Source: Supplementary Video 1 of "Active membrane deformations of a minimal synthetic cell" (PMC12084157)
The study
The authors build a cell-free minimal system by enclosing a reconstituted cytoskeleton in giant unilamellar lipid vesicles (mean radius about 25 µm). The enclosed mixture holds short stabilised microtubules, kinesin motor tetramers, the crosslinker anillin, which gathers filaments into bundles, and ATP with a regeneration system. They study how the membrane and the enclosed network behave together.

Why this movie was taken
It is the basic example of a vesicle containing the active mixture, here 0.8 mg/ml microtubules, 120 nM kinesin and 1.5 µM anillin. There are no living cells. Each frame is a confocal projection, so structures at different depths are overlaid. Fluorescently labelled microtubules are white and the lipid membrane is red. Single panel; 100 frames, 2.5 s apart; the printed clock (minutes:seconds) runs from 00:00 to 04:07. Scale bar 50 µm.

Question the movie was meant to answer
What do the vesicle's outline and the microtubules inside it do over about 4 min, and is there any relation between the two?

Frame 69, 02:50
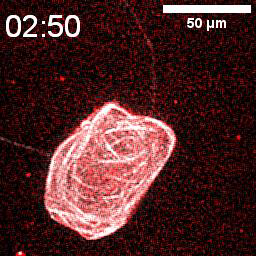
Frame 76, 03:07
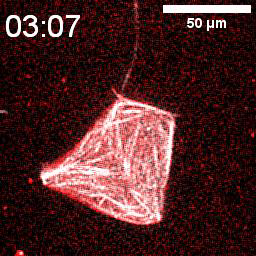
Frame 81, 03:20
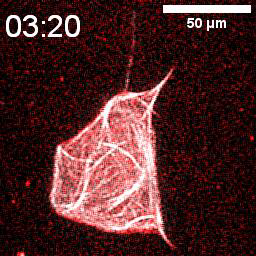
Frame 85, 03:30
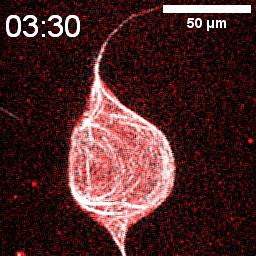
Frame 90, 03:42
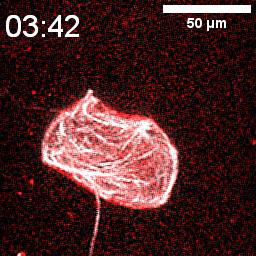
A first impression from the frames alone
One edge cable advances both ends at once, separating them faster than single kinesins walk. Seen: bundles condense along the flank from 03:10. Tip-to-tip distance goes from about 60 µm to 70 µm by 03:15 and about 100 µm by 03:20, when the flank is nearly straight. It then bows outward by 03:25 to 03:30. Calculated from those lengths: about 6 µm/s between 03:15 and 03:20. Known: kinesin-1 walks at up to roughly 1 µm/s. Inference: either sliding sums over many filament overlaps in series, or bending energy stored while the flank was concave is released as the cable straightens. The earlier inward curve followed by fast straightening makes a bowstring-like release worth separating from steady motor sliding.

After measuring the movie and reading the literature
A lengthening filament line pushes out two horns
In one event, two horns of an artificial cell separated at about 6 micrometres per second, and over ten seconds the line of filament bundles joining them became longer rather than only straighter, although the sliding thought to cause this was not seen.

Between 03:10 and 03:25 one side of this vesicle turns from a concave flank into a long line ending in two horns. Does the line lengthen, or does a bent cable spring straight? The decisive tests of cause, marks on the filaments and 3D contours at later times, cannot be made from these files. This is one event in one vesicle, with no independent repeat among five movies opened.

The first reader's numbers hold. The chord grows from 71 µm at frame 79 to 102 µm at frame 81, or 6.2 ± 0.7 µm/s. That is about 3 µm/s per end, unevenly, the bottom tip moving only 0.65 µm/s in one step. A third tip, a separate horn at frames 35-40, moves at 2.8-4.1 µm/s.

In projection the traced line grows from 86 to 109 µm during the same 5 s, so straightening supplies about a quarter of the separation. The line goes on growing to at least 141 µm at frame 83 while it bows outward. A released spring should stop at straight, though a reshaping vesicle could also bow the line.

Projection can hide depth. The right pane of Supplementary Video 4 is a rotating view of this vesicle frozen at frame 79. It gives a 3D chord of at most about 73 µm, which makes a horn merely turning into view unlikely, although the tips are dim. The 3D contour, corrected to the outer tips, is about 88-98 µm along the near flank and up to 106 µm along the far one. This goes partly against my reading: on the longest path, stored slack could supply nearly all of the fast 5 s step. Over 10 s the contour still gains at least 35 µm on every path, so release alone is unlikely to explain the whole event.

'One cable' is not supported. Bundles run along both rims of the flank and several meet at each corner, so feed-in from neighbouring edges remains possible.

The comparison with one kinesin is no puzzle. With microtubules of about 1 µm, ninety overlaps in series need about 0.06 µm/s each; this is arithmetic, not observation. Telescoping is described for kinesin bundles (PMC11268426). The source paper says bundles extend and poke out tubes, and shows what looks like this frame in Fig. 3a. In what I read it gives only a tangential speed of about 1 µm/s. Figs 2 and 5 and the supplementary figure pages remained unopened. What is added is a speed and a contour measurement for one ordinary case of extensile growth.

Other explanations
1. BOWSTRING RELEASE as main driver over 10 s, about 0.10. For: flank concave at frames 78-80; chord rate jumps; 3D slack at frame 79 is about 15-33 µm against a gain of >=29 µm by frame 81, so in the fast 5 s step it may supply from about half to nearly all on the most generous path. Against: in projection it supplies 8-9 of 31 µm; contour grows >=35 µm by frame 83 on every path; growth continues past straight.
2. FEED-IN of existing bundle through the corners, about 0.2. For: several bundles meet at each corner. Against: nothing decisive. It also needs transport by motors or flow.
3. HIDDEN HORN TURNING INTO VIEW, about 0.05. For: small horns exist at this corner from frame 74, and tip signal in the reconstruction is weak. Against: 3D chord about 73 µm or less at frame 79, projected 102 µm at frame 81. A dim or out-of-stack tip could be missed.
4. SCAN TIMING: up to 2.5 s error gives 4.1-12.4 µm/s for the 5 s step and about 4.7-7.8 µm/s over 10 s; changes the number, not the direction.
5. 'FASTER THAN ONE KINESIN' as anomaly: rejected, because end speed adds over overlaps.

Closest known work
Nearest opened: PMC12084157 (source): same event recorded and same mechanism stated qualitatively. Left as new: the tip speeds and the contour-against-chord measurement for one event.
PMC11268426 (opened, passages): kinesin-14 bundles; describes telescoping, where separation speed rises with separation, and cites it for kinesin-1 nematics. Same principle; differs in motor, no membrane, bleach marks used.
PMC9730755 (opened, passages): kinesin-1 bundles 100-300 µm long that bend and buckle; differs in depletant and no vesicle.
PMC5121334 and PMC7680900 (abstracts only): active nematic shell theory; fascin-actin bundles shaping vesicles.
The classic extensile-bundle and active-vesicle experiments searched by title were not returned and so were not compared.

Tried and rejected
Repeated frames: none. First template match at scale about 0.6 was wrong; redone at scale 1. Brightest-column tracking of tips was noisy; back-projection used instead. 3D contour depends on path weighting (82-100 µm to inner tips), so the range and the longest case are reported. The earlier draft compared inner-tip 3D contours with outer-tip projected ones; a correction of about 6 µm is now added and the 5 s claim withdrawn. Linear and exponential growth could not be separated.

